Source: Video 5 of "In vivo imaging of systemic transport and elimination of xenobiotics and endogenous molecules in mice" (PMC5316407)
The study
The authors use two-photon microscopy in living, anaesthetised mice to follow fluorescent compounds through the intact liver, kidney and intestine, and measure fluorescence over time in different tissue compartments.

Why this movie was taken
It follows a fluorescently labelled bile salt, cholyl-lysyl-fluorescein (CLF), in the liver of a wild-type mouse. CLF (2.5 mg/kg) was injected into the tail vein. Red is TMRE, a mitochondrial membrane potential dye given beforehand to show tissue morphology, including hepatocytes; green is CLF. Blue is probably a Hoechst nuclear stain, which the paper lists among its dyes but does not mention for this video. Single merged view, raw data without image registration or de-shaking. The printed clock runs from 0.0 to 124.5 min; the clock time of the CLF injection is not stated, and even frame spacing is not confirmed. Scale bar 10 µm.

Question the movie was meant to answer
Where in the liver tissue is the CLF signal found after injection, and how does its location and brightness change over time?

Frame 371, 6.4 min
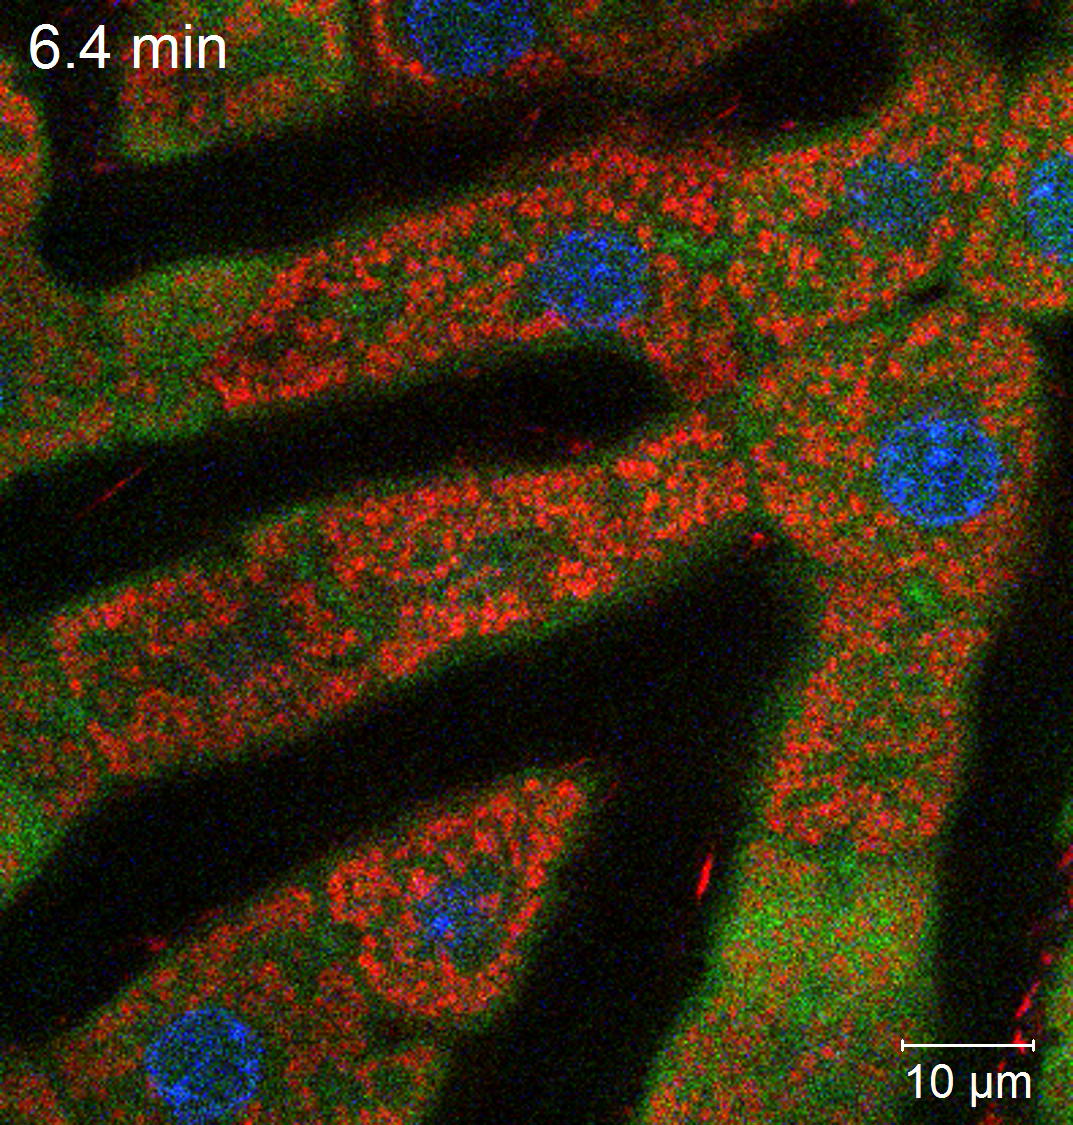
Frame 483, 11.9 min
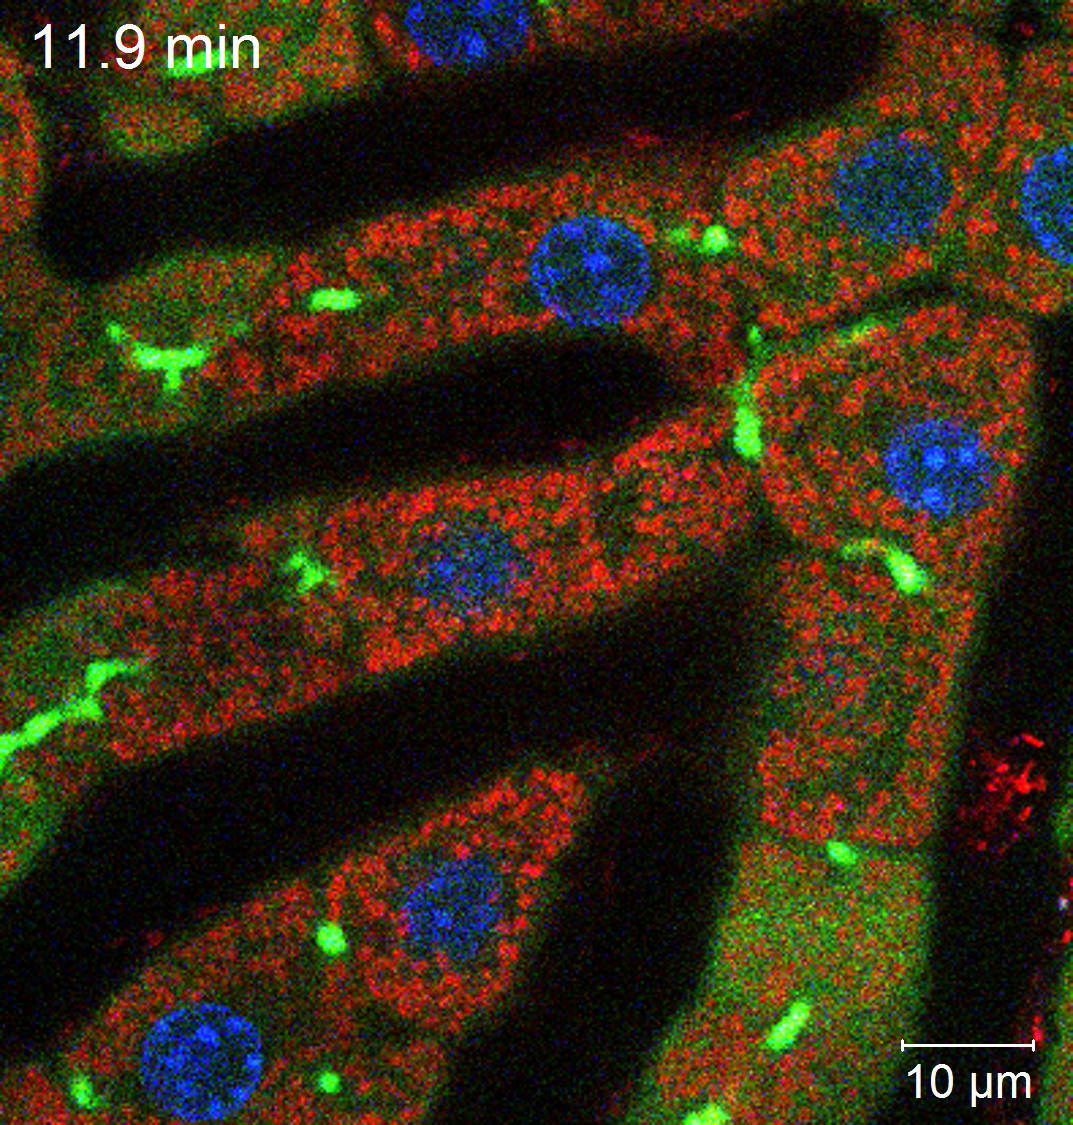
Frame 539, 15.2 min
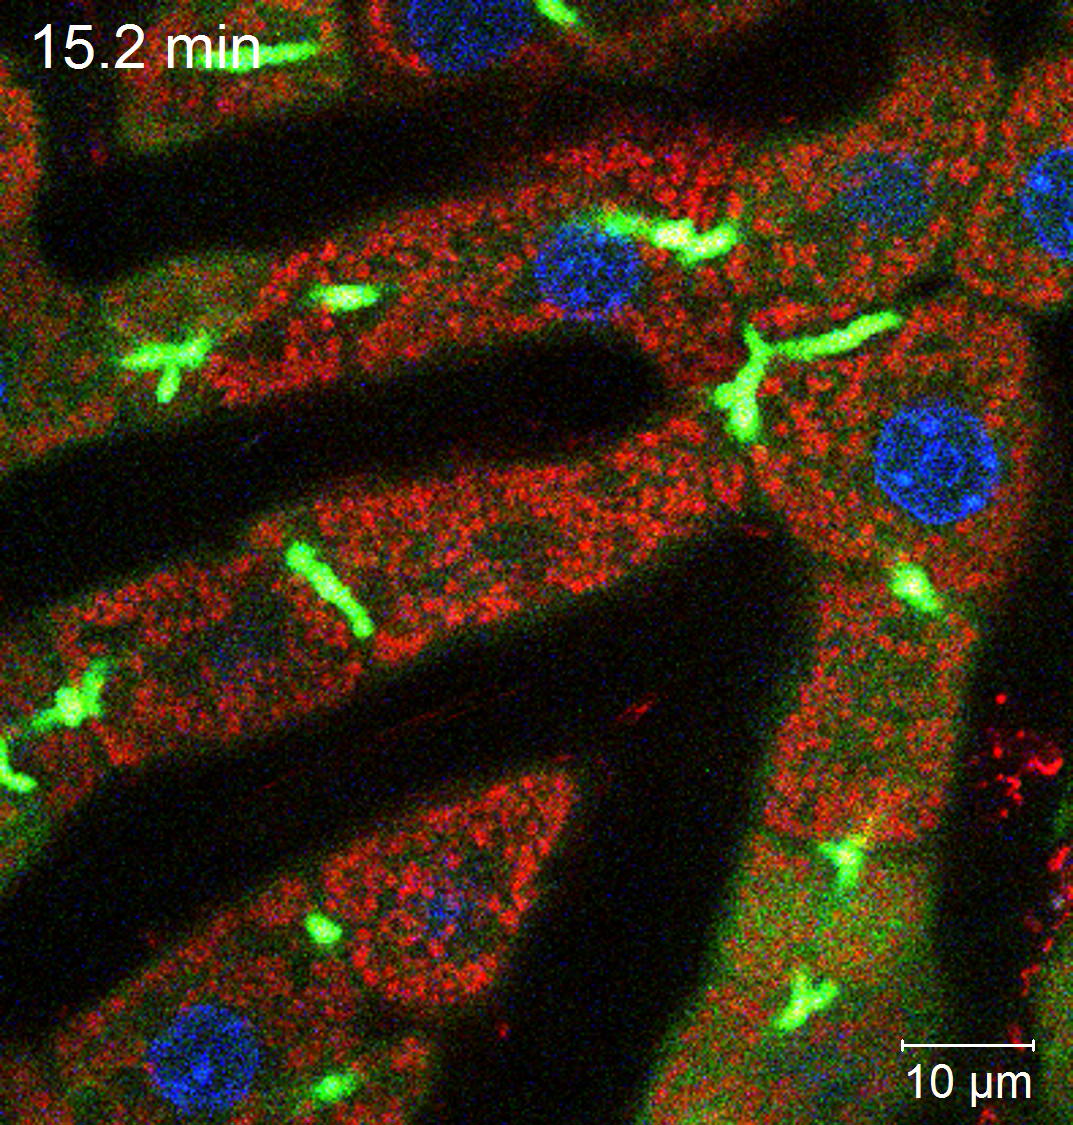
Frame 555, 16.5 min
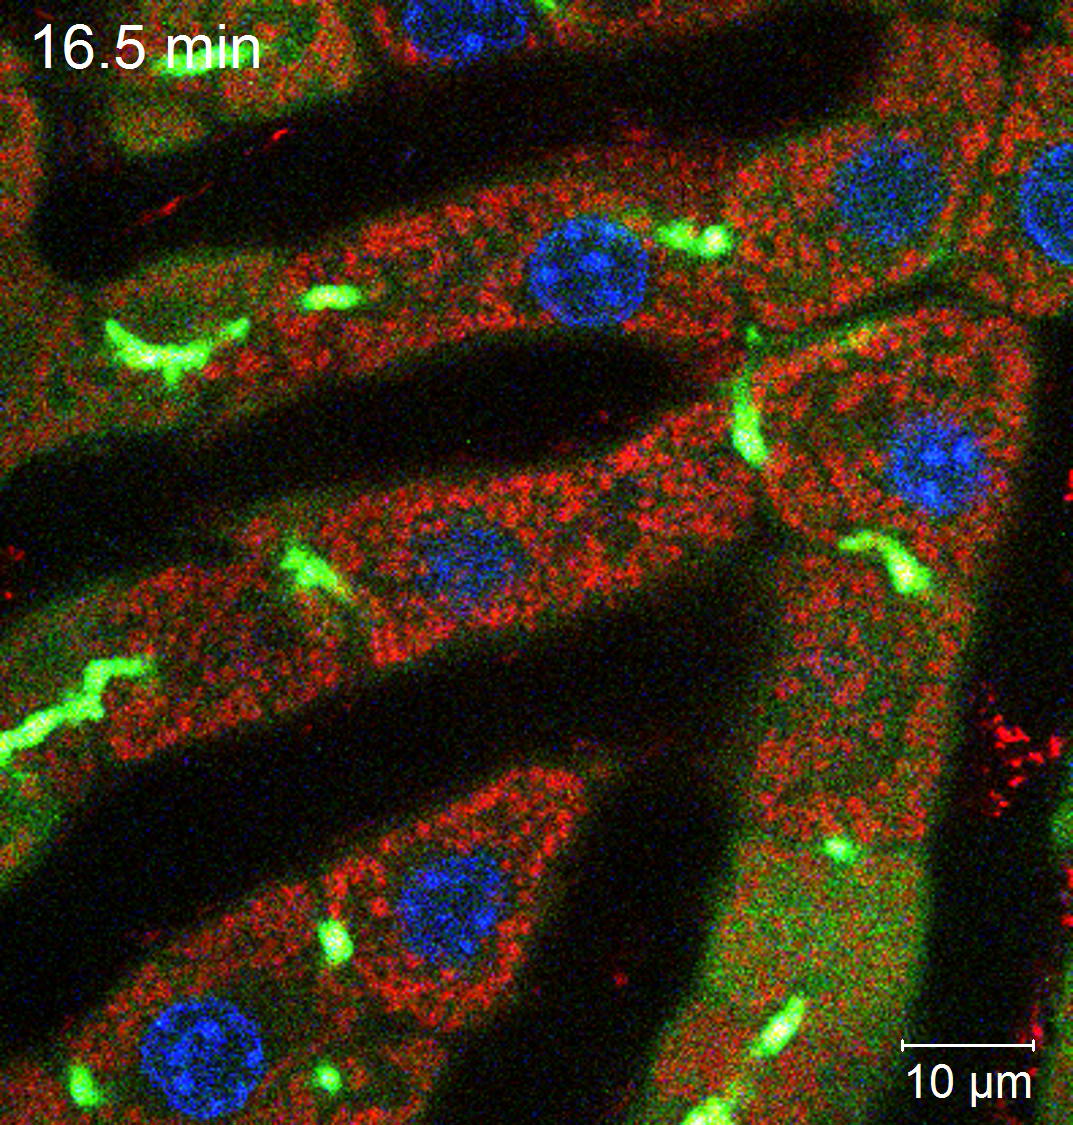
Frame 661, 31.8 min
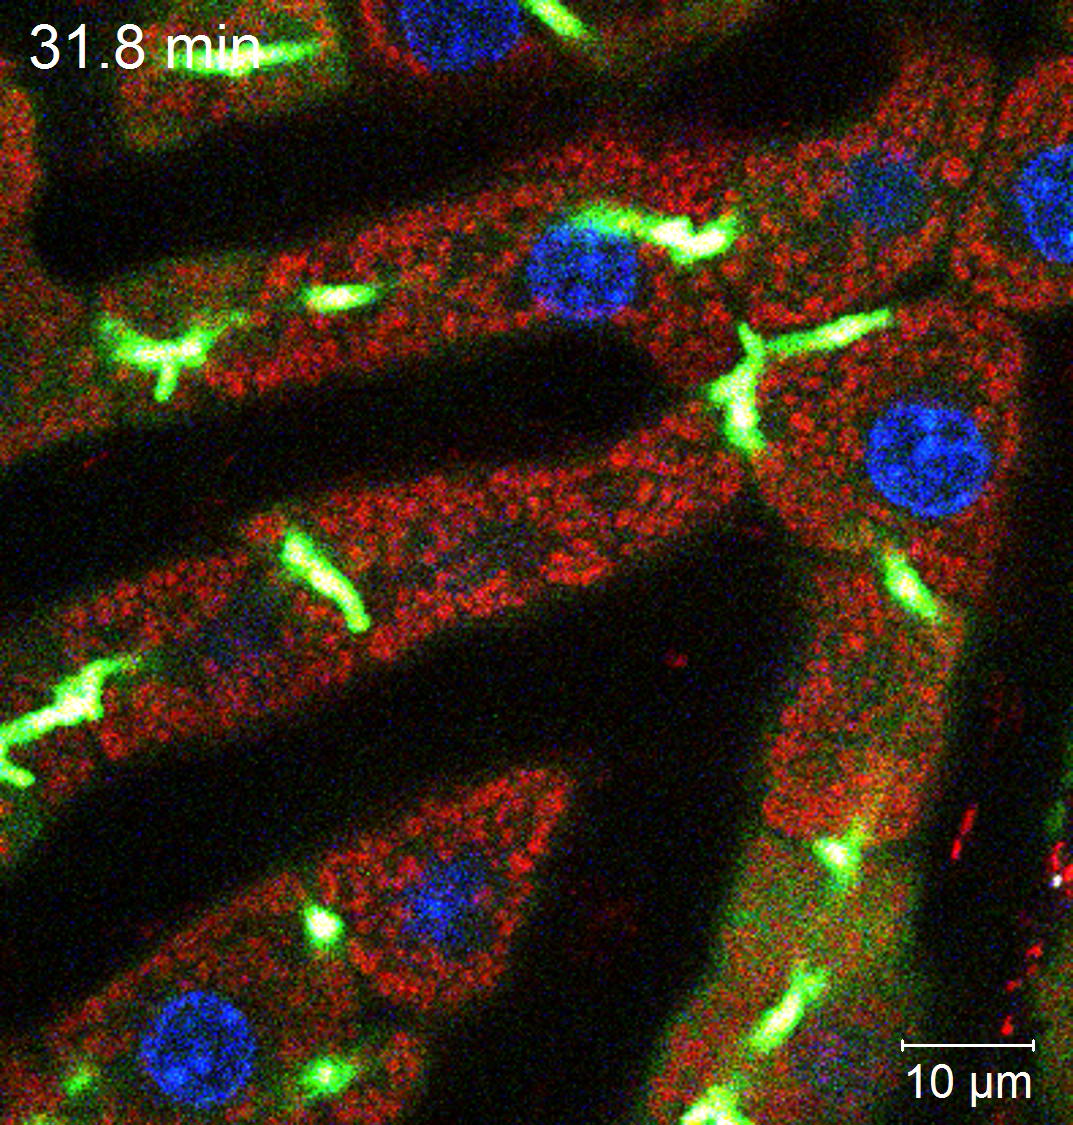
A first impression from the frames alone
One heavily loaded hepatocyte keeps its CLF for about 25 min, while another CLF-rich region empties early. The pale hepatocyte holds about twice its neighbours' CLF and begins to empty clearly only after about 25 min, although bright canaliculi touch both its ends. A second pale, mitochondria-poor region in the upper plate is also well loaded at 3.5-8.6 min, but it looks much dimmer by about 22-26 min, when the pale hepatocyte remains bright. If both are ordinary hepatocyte cytoplasm, strong loading alone does not explain late emptying. Inference: the pale cell more likely has weaker apical export, stronger cytosolic binding or a sequestered pool. The upper-plate patch may be only a grazing section, which weakens the comparison.

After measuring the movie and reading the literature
One bile-salt-loaded liver cell empties late
In one field of mouse liver, the cell profile that took up the most fluorescent bile salt still held about 96% of it at 20-23 minutes, the most of 12 regions measured, but the patch it was compared with did not empty unusually early, and the cause is untested.

Hepatocytes take cholyl-lysyl-fluorescein from blood and export it into bile canaliculi. The first reader saw one pale hepatocyte keep its dye for about 25 minutes while another bright patch emptied early.

The second half fails. At 20-23 minutes the patch kept 82%, fifth of 12 regions and between its two neighbours (79% and 87%). Only from 27-31 minutes is it below both, at 67% and eighth of 12. The better contrast is the round cell: loaded like the patch, it kept 68%.

The first half mostly holds. The pale profile was about 1.5 times as bright as its plate neighbours and about twice the left-hand cells. The excess was present before canaliculi filled, without clipped pixels. More than 45 pixels from bright lumen it kept 96% at 20-23 minutes and 91% at 27-31, first of 12 both times; the next region kept 89% and 83%. Its absolute loss at 20-23 minutes, 4 grey levels, was also the smallest. At 13-15 minutes it tied with the cell below, and by 36-40 minutes the two were level again. So the delay lasts roughly from 15 to 30 minutes, in one profile.

I tested explanations that would make this trivial. Sideways glow from canaliculi dies out by about 40 pixels in two other cells, while the pale cell still reads 98% at 40-60 pixels. Its left edge did fall to about 91-93%, but edges move with small misalignment. Glow from canaliculi above or below needs a z-stack and is not excluded: later depth shifts bring canaliculi across this cell. A regional gradient was not supported: distance between regions did not predict difference in retention up to 31 minutes, nor did starting TMRE. Load correlated weakly with early retention (0.57, p=0.051), so load may contribute. Simple saturation fits poorly, since the fullest cell lost least.

What is seen is unequal net loss between regions of one field. Why is untested: weak export, binding, sequestration and continued uptake all fit. Both pale profiles are small and show no nucleus, so either may be a grazing section.

The paper calls the hepatocyte signal homogeneous and plots one region with a 34-minute half-life; its Figure 4 shows the bright cell without comment. The nearest paper, PMC4332201, already reports bright and dark hepatocytes for another fluorescent bile acid, without a zonal explanation. What remains is one loss curve in vivo, from one animal, with no second liver CLF movie to repeat it.

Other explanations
1. Out-of-plane canalicular glow or depth change makes P's plateau (about 25%). For: P's centre rises to 1.06-1.07 while its left edge falls to 0.91-0.93; later depth shifts bring canaliculi across P; red-pattern correlation drops from 0.90 at 20-27 min to 0.76 at 42-47, so the steep fall overlaps a depth change. Against: P's right edge (0.98) and its 80-110 px bin (0.99) do not fall as lateral glow would predict; excess load came before filling. Axial glow untested.

2. Export saturated by high load (about 10%). For: weak early correlation of load with retention (0.57, p=0.051). Against: similar export capacity predicts an absolute loss at least equal to neighbours', but P's was the smallest of 12 at 20-23 min (4.0). Continued uptake could mask this, though the sinusoid was dim (about 10) by 6.4 min.

3. Regional or lobular gradient (about 5%). Against: Mantel and TMRE tests above. For: the slow plate P, Bot, N1 holds ranks 1, 2 and 4 of 12 at 20-23 min.

4. Weak apical export, strong binding or sequestration in P, the reader's inference: one possible mechanism inside the best explanation, not separable from continued uptake; perhaps a third of that 60%.

5. Grazing section: P is about 13 x 10 um and U about 11 x 6 um, neither with a visible nucleus. Both may be cell caps, which weakens the comparison for both, not just U.

6. Bleaching or display scaling: cannot by itself give different retention at equal starting level (R v U). M's fall (57.7 to 34.1 by 36-40 min) is in line with the published plot.

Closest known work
Nearest: PMC4332201 (opened at passages). Fluorescent bile acid accumulation varies between hepatocytes in culture and in sections of perfused rat liver (bright and dark groups), with no strong correlation to two zonal markers in culture; it cites earlier reports of the same; single cultured cells rise and fall in cytosolic signal over time. Same: neighbouring hepatocytes hold unequal bile acid, without a zonal explanation. Left as new: an in vivo loss curve for one highly loaded profile against 11 other regions, for CLF in mouse.

PMC8166722 (opened at passages): aflatoxin B1 leaves pericentral cytoplasm with half-life about 63 min v about 9 min periportally, peak cytoplasmic intensity unrelated to zone. Same: clearance differs between hepatocytes in vivo. Differs: compound, and a clear zonal order not found here.

PMC11579514 (opened at passages): intravital NBD-taurocholate averaged by compartment; CLF is an OATP and MRP2 substrate.

PMC11628858 (opened at passages): hepatocyte hopping by Mrp3 and Oatp, a possible route to unequal net loss; not imaged per cell.

PMC5316407 (source, opened): single hepatocyte region.

Milkiewicz 2001, cited in PMC4332201, was not found in the search and not read.

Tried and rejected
My earlier reading of a regional gradient plus lateral canalicular glow was tested and largely withdrawn. A strict canalicular mask removed bright pixels inside P only after 6.9 min and made a false step (105.6 to 101.7); replaced in a check. Per-frame sinusoid subtraction (plot) gave a false dip near 55-60 min as tissue entered the lumen region; a fixed offset was used. A local re-registration run returned no output and is not used. Shifting the frame sideways by up to 12 px changes P's edges a lot (right-hand edge column 0.37 to 1.14 at 20-23 min) but leaves its inner columns at about 0.9-1.08, so edge values alone are unreliable. No half-lives were fitted. Claims after about 40 min are weak because depth changed. Frame times are interpolated between the given clock anchors.

